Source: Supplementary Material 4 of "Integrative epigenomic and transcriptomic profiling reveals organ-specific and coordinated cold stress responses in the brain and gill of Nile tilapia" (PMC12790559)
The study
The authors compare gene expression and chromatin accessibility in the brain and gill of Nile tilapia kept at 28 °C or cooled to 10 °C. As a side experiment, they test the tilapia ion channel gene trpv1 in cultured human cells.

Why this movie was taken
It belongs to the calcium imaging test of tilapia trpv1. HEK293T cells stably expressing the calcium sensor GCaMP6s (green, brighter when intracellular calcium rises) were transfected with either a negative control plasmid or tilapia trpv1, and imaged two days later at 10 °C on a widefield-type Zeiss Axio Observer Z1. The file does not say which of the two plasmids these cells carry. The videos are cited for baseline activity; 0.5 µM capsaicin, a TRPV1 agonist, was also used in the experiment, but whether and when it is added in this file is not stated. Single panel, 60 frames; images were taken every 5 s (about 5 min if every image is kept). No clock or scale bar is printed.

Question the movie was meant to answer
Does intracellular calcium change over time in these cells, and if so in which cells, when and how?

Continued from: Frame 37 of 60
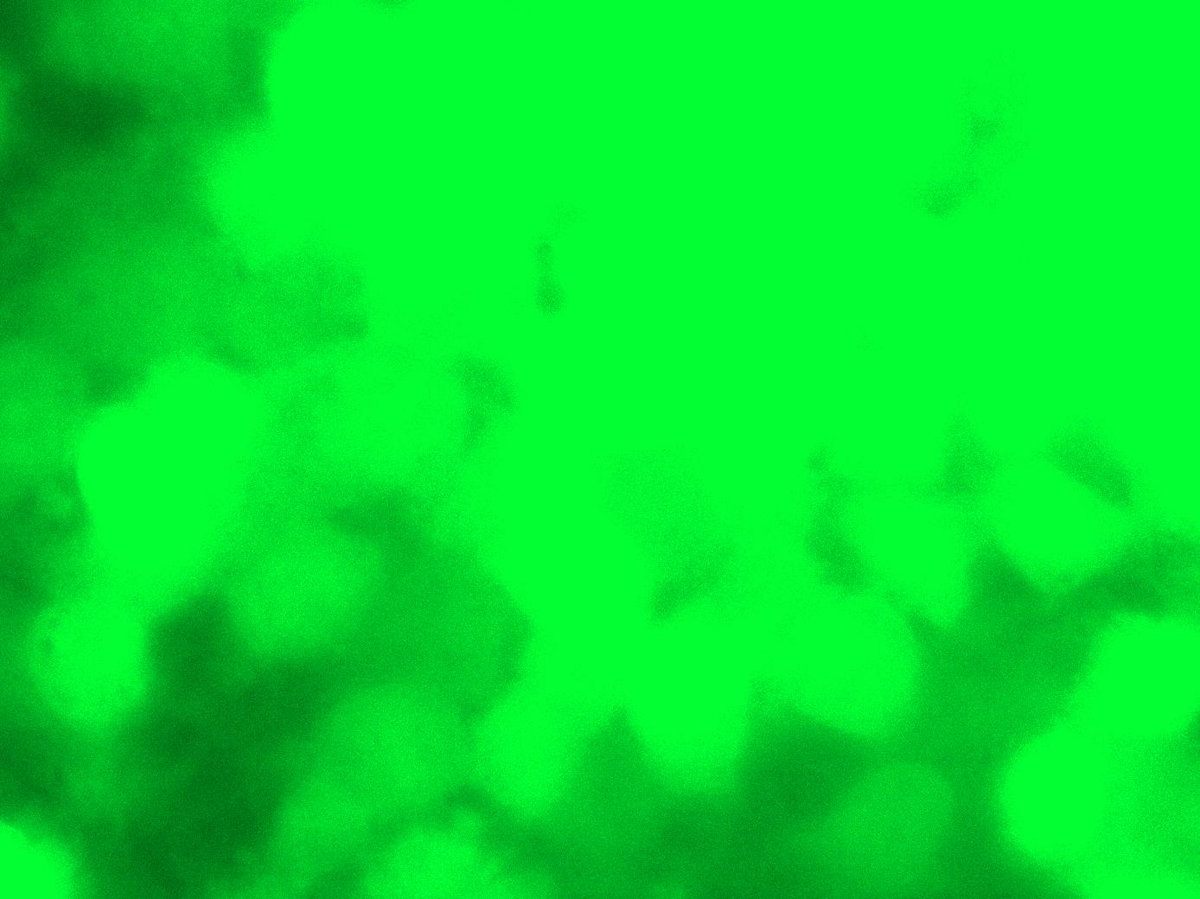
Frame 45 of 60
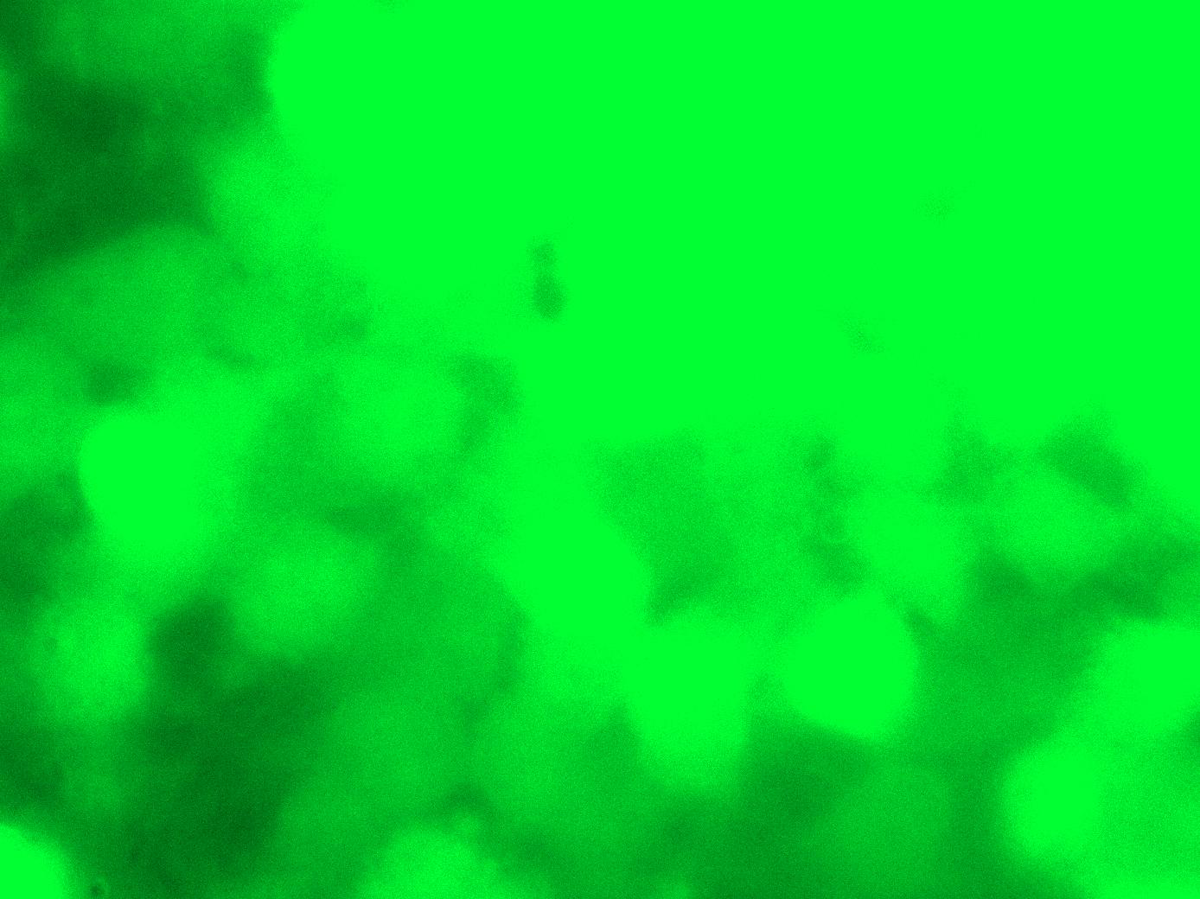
Calcium clearance is now spreading from the left and lower-left cells into the centre and lower right, with each cell on its own schedule. A small cell at the lower centre drops below saturation over about 20 s and by 40 s nearly merges with its surroundings, as does the rounded cell to its left. Two cells near the right-hand gap lose saturation mainly in the last 15 s. The rounded cell below them stays saturated, its outline sharpening as glare around it falls, so bleaching or dimmer illumination cannot explain the pattern. The long-lit left responder keeps only its left part saturated; the fading part may be an overlapping neighbour.

Upper-centre and upper-right cells remain clipped, and a gap among the upper-right ones fills in, so entry or release there probably still matches removal. Early responders do not all recover first, which suggests cells differ in channel number, store content or pump capacity.

A brightening shared by nearly the whole unclipped field in the first 5 s is not a calcium response; the cell-by-cell declines that follow are.

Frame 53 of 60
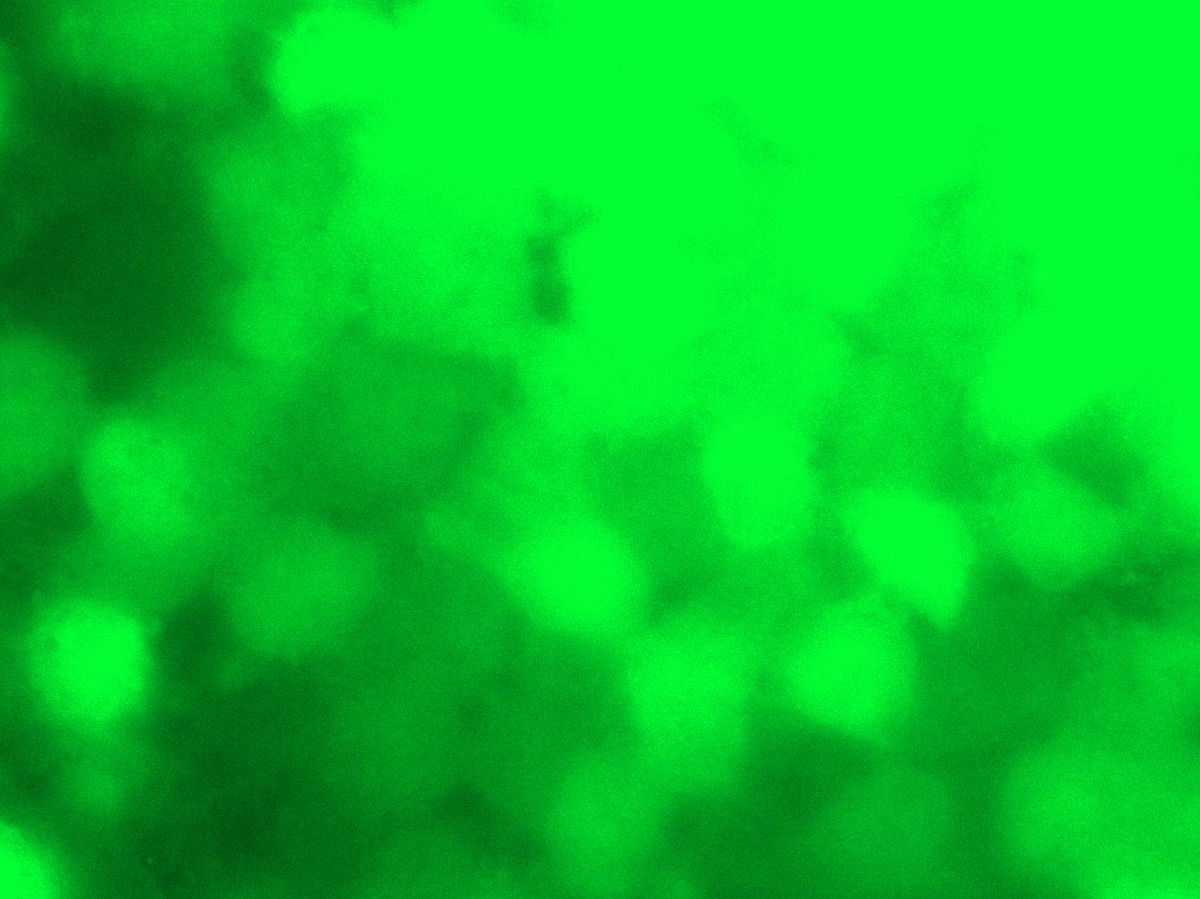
Calcium clearance now reaches even the longest-held responders, while a few cells gain calcium again. The left responder drops below saturation over about 25 s and keeps dimming, the rounded cell near the right-hand gap follows, and the lower-right cells fade. The upper-centre saturation breaks into separate cells, but many at upper right remain clipped.

Against this decline, a rounded lower-left cell brightens nearly to saturation within about 20 s and then holds almost steady, and a cell near the bottom centre rises again at about the same time. After about 25 s the cell beside the right-hand gap that had recently dimmed flares again, and the cell to its left flares in the same 5 s step, reaching saturation within another 5 s. A further cell beside the gap begins to rise afterwards. Fading glare can sharpen outlines but cannot raise a cell's signal, and a focus shift would not readily produce such staggered rises.

Repeated rises resemble the oscillations that IP3-driven store release and refilling produce in other cells, perhaps sustained by ATP. TRPV1 reopening, or entry that triggers store release, remains possible; without the plasmid's identity, these cannot be separated.

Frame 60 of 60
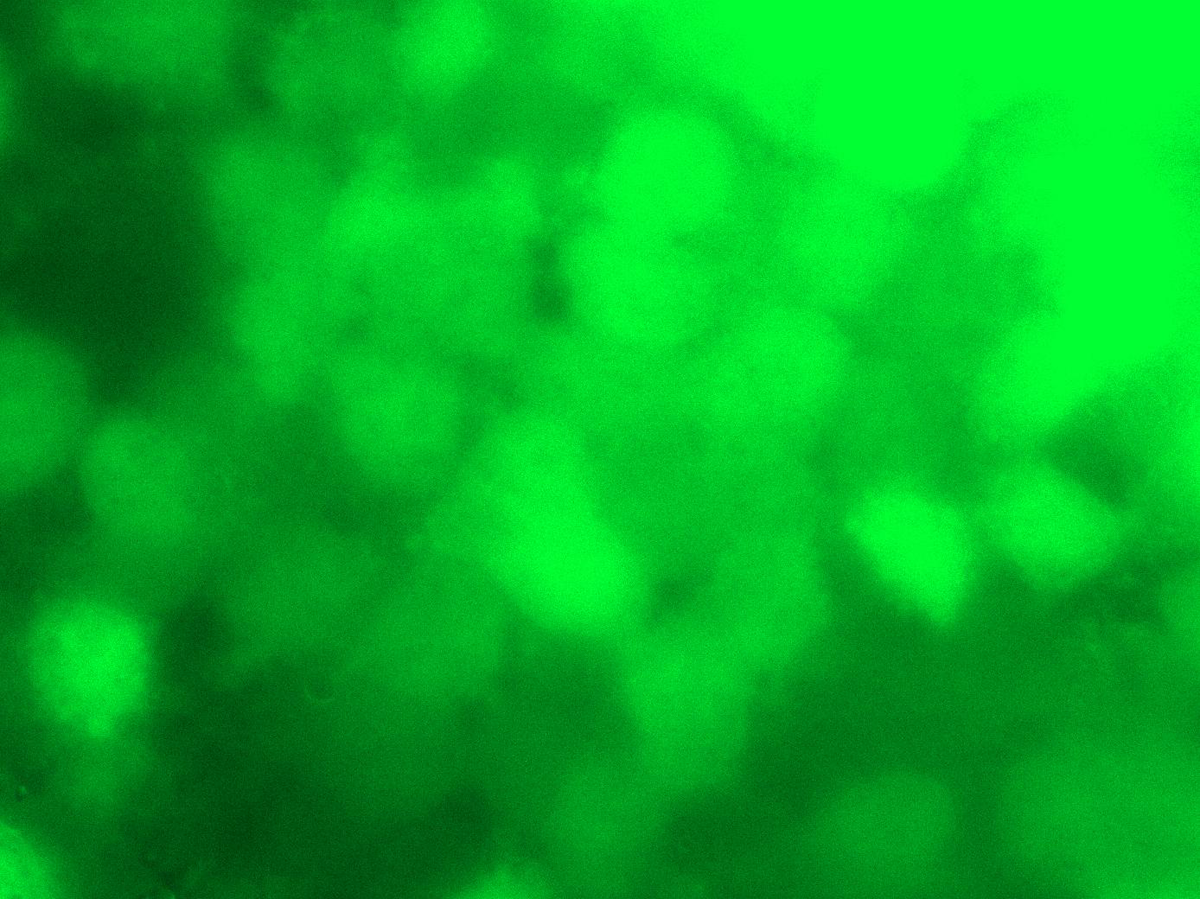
Calcium clearance now dominates most of the layer, but individual cells still fire new rises against it. The upper-centre cells drop out of saturation and separate into distinct bodies, and the lower-right cells keep fading. A rounded cell below the flaring right-hand one dims into its surroundings within about 20 s. Only a shrinking upper-right group stays clipped.

Meanwhile, the flaring cell's right neighbour climbs to near saturation within about 10 s, then eases slightly. In the last 10 s a cell just above the bright lower-centre cell lights up strongly, while the lower-centre cell itself only stops dimming; a dim cell farther to the lower left rises with it. A brief dip about 10 s before the end is shared by the whole field, so it says nothing about calcium, but the new rises are cell-shaped and exceed the recovery from that dip.

Each cell therefore seems to balance removal against renewed entry or store release on its own schedule. The near-simultaneous late rises hint at local signalling. Recording ends before the whole layer recovers, showing large, staggered calcium responses without revealing whether TRPV1, capsaicin or purinergic signalling caused them.

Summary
HEK293T cells keep cytosolic calcium low by pumping it out of the cell or into the endoplasmic reticulum; GCaMP6s brightens when entry or store release outruns removal. From 0 to 45 s most cells stay steady, two bright ones dim, probably ending earlier calcium rises, and a few gain slowly. At about 50 s the focus jumps to a new level and display or camera settings probably change too, so brightness cannot be compared across that step; added solution is a possible cause. A first small rise comes at about 65 s, and from 70 s cells flood with calcium in scattered spots and local clusters, some saturating the image within 5 s. By 100 s the rise has spread through many cells, and by about 125 s most are high. The first cells at the lower left and bottom begin to fade at about 130–145 s; clearance then takes in more of the left and lower left, and reaches the centre and lower right by 220 s. From 220 to 295 s decline dominates, yet some cells rise again. At the end an upper-right group is still saturated, and the layer has not fully recovered.

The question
Yes: intracellular calcium changes strongly, so the movie answers this clearly in outline and partly in detail. Frames 1–10 show a mostly quiet layer, frames 14–26 staggered recruitment of most cells, and frames 27–60 uneven recovery with renewed rises. Sharp-edged flares beside unchanged neighbours cannot come from focus or bleaching alone. The step into frame 11 cannot be read for calcium, field-wide dips at frames 37 and 58 are not calcium, and saturation, out-of-focus light and overlapping cells hide peak sizes and some timings, especially at upper right. The paper's other calcium video (MOESM3) shows no focus jump and no population response: a few isolated cells flare, the first strongly at about 80 s, over roughly a tenth of the field, whereas here nearly three quarters of the field reaches or nears saturation. The two videos therefore differ greatly, but neither states its plasmid or any addition and only this one was visibly disturbed, so the difference does not prove TRPV1 activity at 10 °C.

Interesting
First, responders recruit their neighbours over 5–15 s while separate sites also start (frames 15–26). Released ATP or gap junctions could relay the signal; HEK293 cells have endogenous Cx43 and Cx45 (PMC11346430). Clustered transfection could look similar. I am moderately confident of the pattern, less of the cause. Apyrase, P2Y blockers or gap-junction blockers should reduce the spread if it is relayed.

Second, some cells rise again while neighbours clear calcium, the earliest at about 145–160 s (frames 30–33) and more in frames 46–60, including two adjacent cells in the same 5 s step. This could reflect IP3-driven cycles of store release or renewed channel entry. I am fairly confident of the rises, unsure of the mechanism. Calcium-free medium and, separately, thapsigargin to empty stores would distinguish them.

Third, the flares begin about 15–20 s after the focus jump. This could be agonist mixing or a mechanical response to added fluid; confidence is low because no addition is documented. Zebrafish TRPV1 is reported to be capsaicin-insensitive, while masu salmon TRPV1 responds but needs higher concentrations than mammalian channels (PMC9309644), so a response to 0.5 µM capsaicin should not be assumed in tilapia. Vehicle and capsaicin additions to cells carrying each plasmid, with a transfection marker, would test this.

